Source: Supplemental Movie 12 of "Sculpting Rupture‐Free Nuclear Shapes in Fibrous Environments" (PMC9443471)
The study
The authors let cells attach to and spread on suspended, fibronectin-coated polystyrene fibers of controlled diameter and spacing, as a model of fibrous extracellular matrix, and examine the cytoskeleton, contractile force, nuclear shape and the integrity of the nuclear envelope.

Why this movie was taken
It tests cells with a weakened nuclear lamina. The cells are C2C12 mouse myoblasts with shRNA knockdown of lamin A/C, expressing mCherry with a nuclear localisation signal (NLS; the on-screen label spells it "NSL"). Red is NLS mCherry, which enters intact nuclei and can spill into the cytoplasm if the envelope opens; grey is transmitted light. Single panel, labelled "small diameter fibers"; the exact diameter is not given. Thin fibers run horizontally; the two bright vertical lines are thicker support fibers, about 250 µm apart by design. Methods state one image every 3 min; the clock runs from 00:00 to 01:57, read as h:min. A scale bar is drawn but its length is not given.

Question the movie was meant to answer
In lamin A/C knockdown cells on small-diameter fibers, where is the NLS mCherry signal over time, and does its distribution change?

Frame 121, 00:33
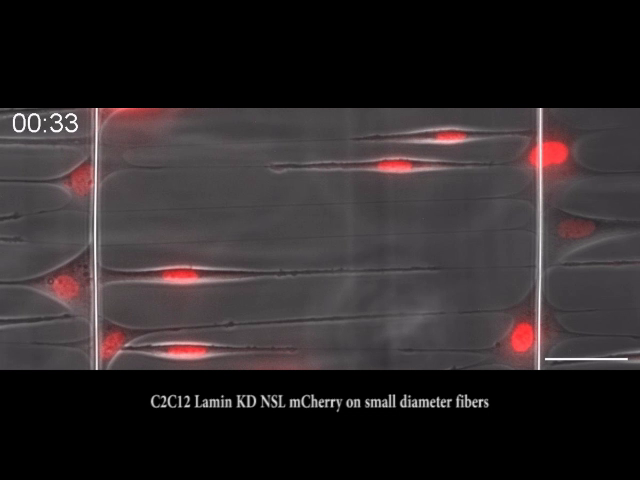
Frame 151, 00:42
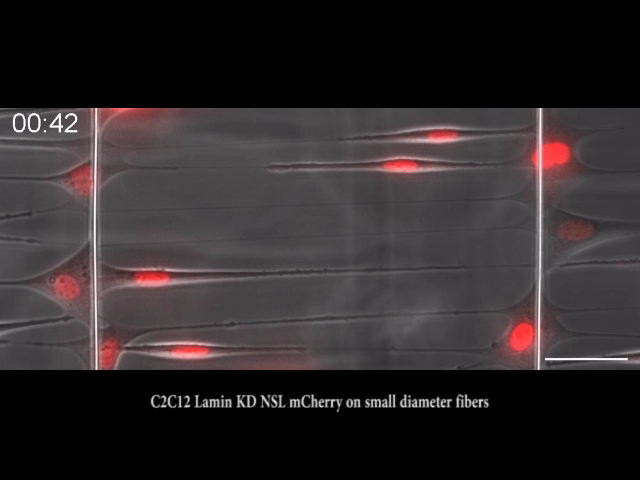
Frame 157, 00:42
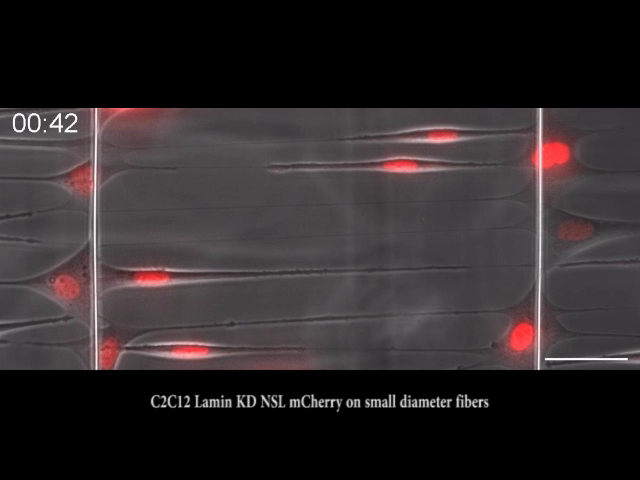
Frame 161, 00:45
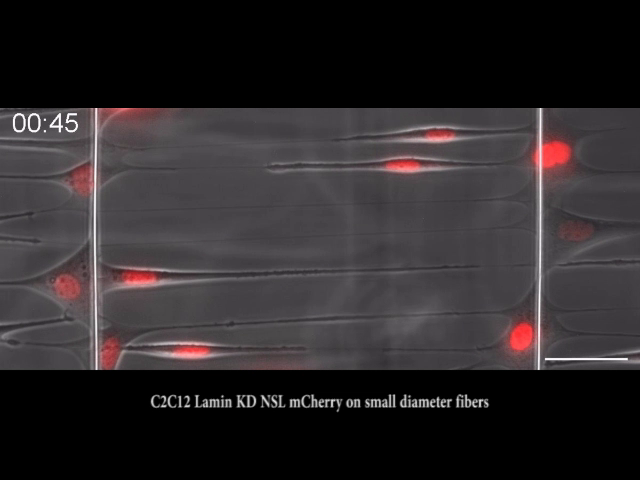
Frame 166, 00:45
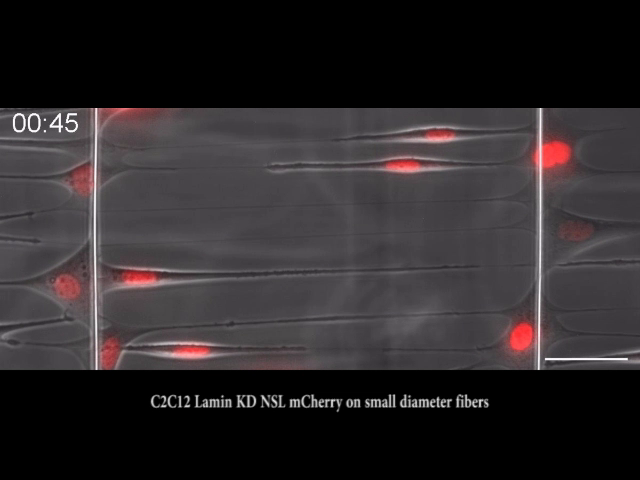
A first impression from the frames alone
Cells send the nucleus one way while the opposite process grows the other way; in the second spindle the new process grows past its old knob-like tip. Seen: in the quick spindle and the second spindle from the top, the nucleus travels tens of micrometres while the far tip lengthens in the opposite direction. In the second spindle the original far end is a small knob; a swelling stays near that place while a thinner process extends well beyond it, mainly after about 00:48. Known: in classical mesenchymal migration the tail shortens as the nucleus advances. Inference: the rear tip may act as a second leading edge, with the knob an old adhesion or reserve of membrane that stays put, so nuclear transport and cell-end polarity can be uncoupled. Rear retraction is then an unlikely motor for the nucleus.

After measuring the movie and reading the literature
Cells lengthen backwards while the nucleus moves forwards
In three of five spindle-shaped muscle precursor cells with reduced lamin A/C on thin suspended fibers, the nucleus travelled about 50-65 µm one way while the tip at the other end grew about 30-45 µm the opposite way, and in one of them the tip grew past a swelling that stayed put.

What is not tested comes first. Nothing in these movies shows what pulls the nucleus, what drives the tip, what the knob is, or whether lamin loss matters; there is no matched control and no actin, adhesion or force label.

What is seen is solid but small. A crawling cell is usually pictured with a tail that lets go as the nucleus advances. In 3 of 5 spindle cells in this movie the far end grew away from the travelling nucleus instead. The movie has 40 distinct images 3 min apart and the struts do not drift. In the second spindle the nucleus went 53 µm right and the opposite tip 45 µm left. In the quick spindle the nucleus went 64 µm left in 54 min and the tip 36-39 µm right. In the fast cell they went 48 µm left and about 29 µm right in about half an hour. The top spindle goes against the pattern: nucleus and free tip move together. The bottom spindle shows opposite motion only at first, then both go right.

In 1 of 5 cells the tip grew about 45 µm past a knob that stayed within about 2 µm for two hours. Bare fiber separates this tip from the neighbour, so the extension is its own. I first thought the knob's changing outline showed it to be cell material; measurement did not confirm that, since its halo is similar on both sides and merely brightens. A bead on the fiber remains almost as likely as a membrane swelling.

The first reader's view that the rear is a second leading edge fits three cells as a description. Tip and nuclear speeds are negatively related in the second spindle but weakly positively in the quick one, so uncoupling is supported in one cell only. Tip retraction is unlikely to move the nucleus in these three cells; contraction behind the nucleus is possible.

In Movie 9 both ends grow while the nucleus shifts only about 4 µm. Movie 13 cannot be scored.

The source cites the movie for nuclear rupture being rare. Its Figure S13d is a still, S12 centres every profile on the nucleus, and Fig 5 and S10 plot shape and adhesions. None tracks nucleus against tip.

Two-ended protrusion with the rear edge moving opposite to the front is already described on 1D lanes, reduced nuclear coupling on suspended fibers in glioma, and tip coiling in C2C12. The result is a clear new example of known behaviour. Only the overgrown knob, a single event, lacks a match in what I read.

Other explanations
1. Late bipolar spreading with a decentring nucleus. For: Movie 9 grows at both ends. Against: there the nucleus moved only about 4 µm; the second spindle's tip was static for 36 min first. About 50% as a contributor; overlaps the best explanation.
2. Extension belongs to another cell. Against: bare fiber lies between the spindle's tip and the neighbour in the sampled strips. Under 5% for the second spindle; about 25% for the quick spindle after 54 min; likewise not excluded for the fast cell after about 36 min.
3. Knob is a fiber bead or debris. For: fixed for two hours; halo fairly symmetric. Against: at the start it is the cell's own ring-like tip, and it brightens about twofold. About 40%. Membrane swelling or old coiled tip about 45%. A strict adhesion site cannot be tested.
4. Cytoplasm pushed into the tail by nuclear arrival. For: quick-spindle overlap at 36-51 min, weak positive relation. Against: negative relation in the second spindle. About 10-15%.
5. Drift, focus or held-frame artefact: under 2%.
6. Lamin-specific effect: untested; about 5%.

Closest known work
Nearest: PMC11062138 (opened), a review of 1D mesenchymal migration. Same: protrusions at both ends most of the time, seen as back-edge motion opposite to the front; rear protrusion hardly affects front motion. Differs: mainly MDA-MB-231 on flat lanes, back edge often oscillates.
PMC9982589 (opened): glioma cells on suspended fibers; stick-slip with slingshot rear, nucleus-body coupling lost without IRSp53. Differs: nucleus against centroid, no opposite tip growth in the passages read.
PMC10497540 (opened): C2C12 tips coil on 200 nm fibers, much less at retracting ends; no overgrown fixed knob in passages read.
PMC5809563 (opened): reversals on single fibers.
Left as new: only the case itself (knockdown myoblasts near struts) and one fixed knob overgrown by its tip.

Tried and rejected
Threshold tip tracking failed. Change-point tracking gave false retraction of the quick tip after 54 min and random positions on bare fiber. Lockstep of tip and nucleus: rejected in the second spindle, undecided in the quick spindle. Shape change of the knob as proof of cell material: measured and not confirmed. Movie 13 tips not measurable.

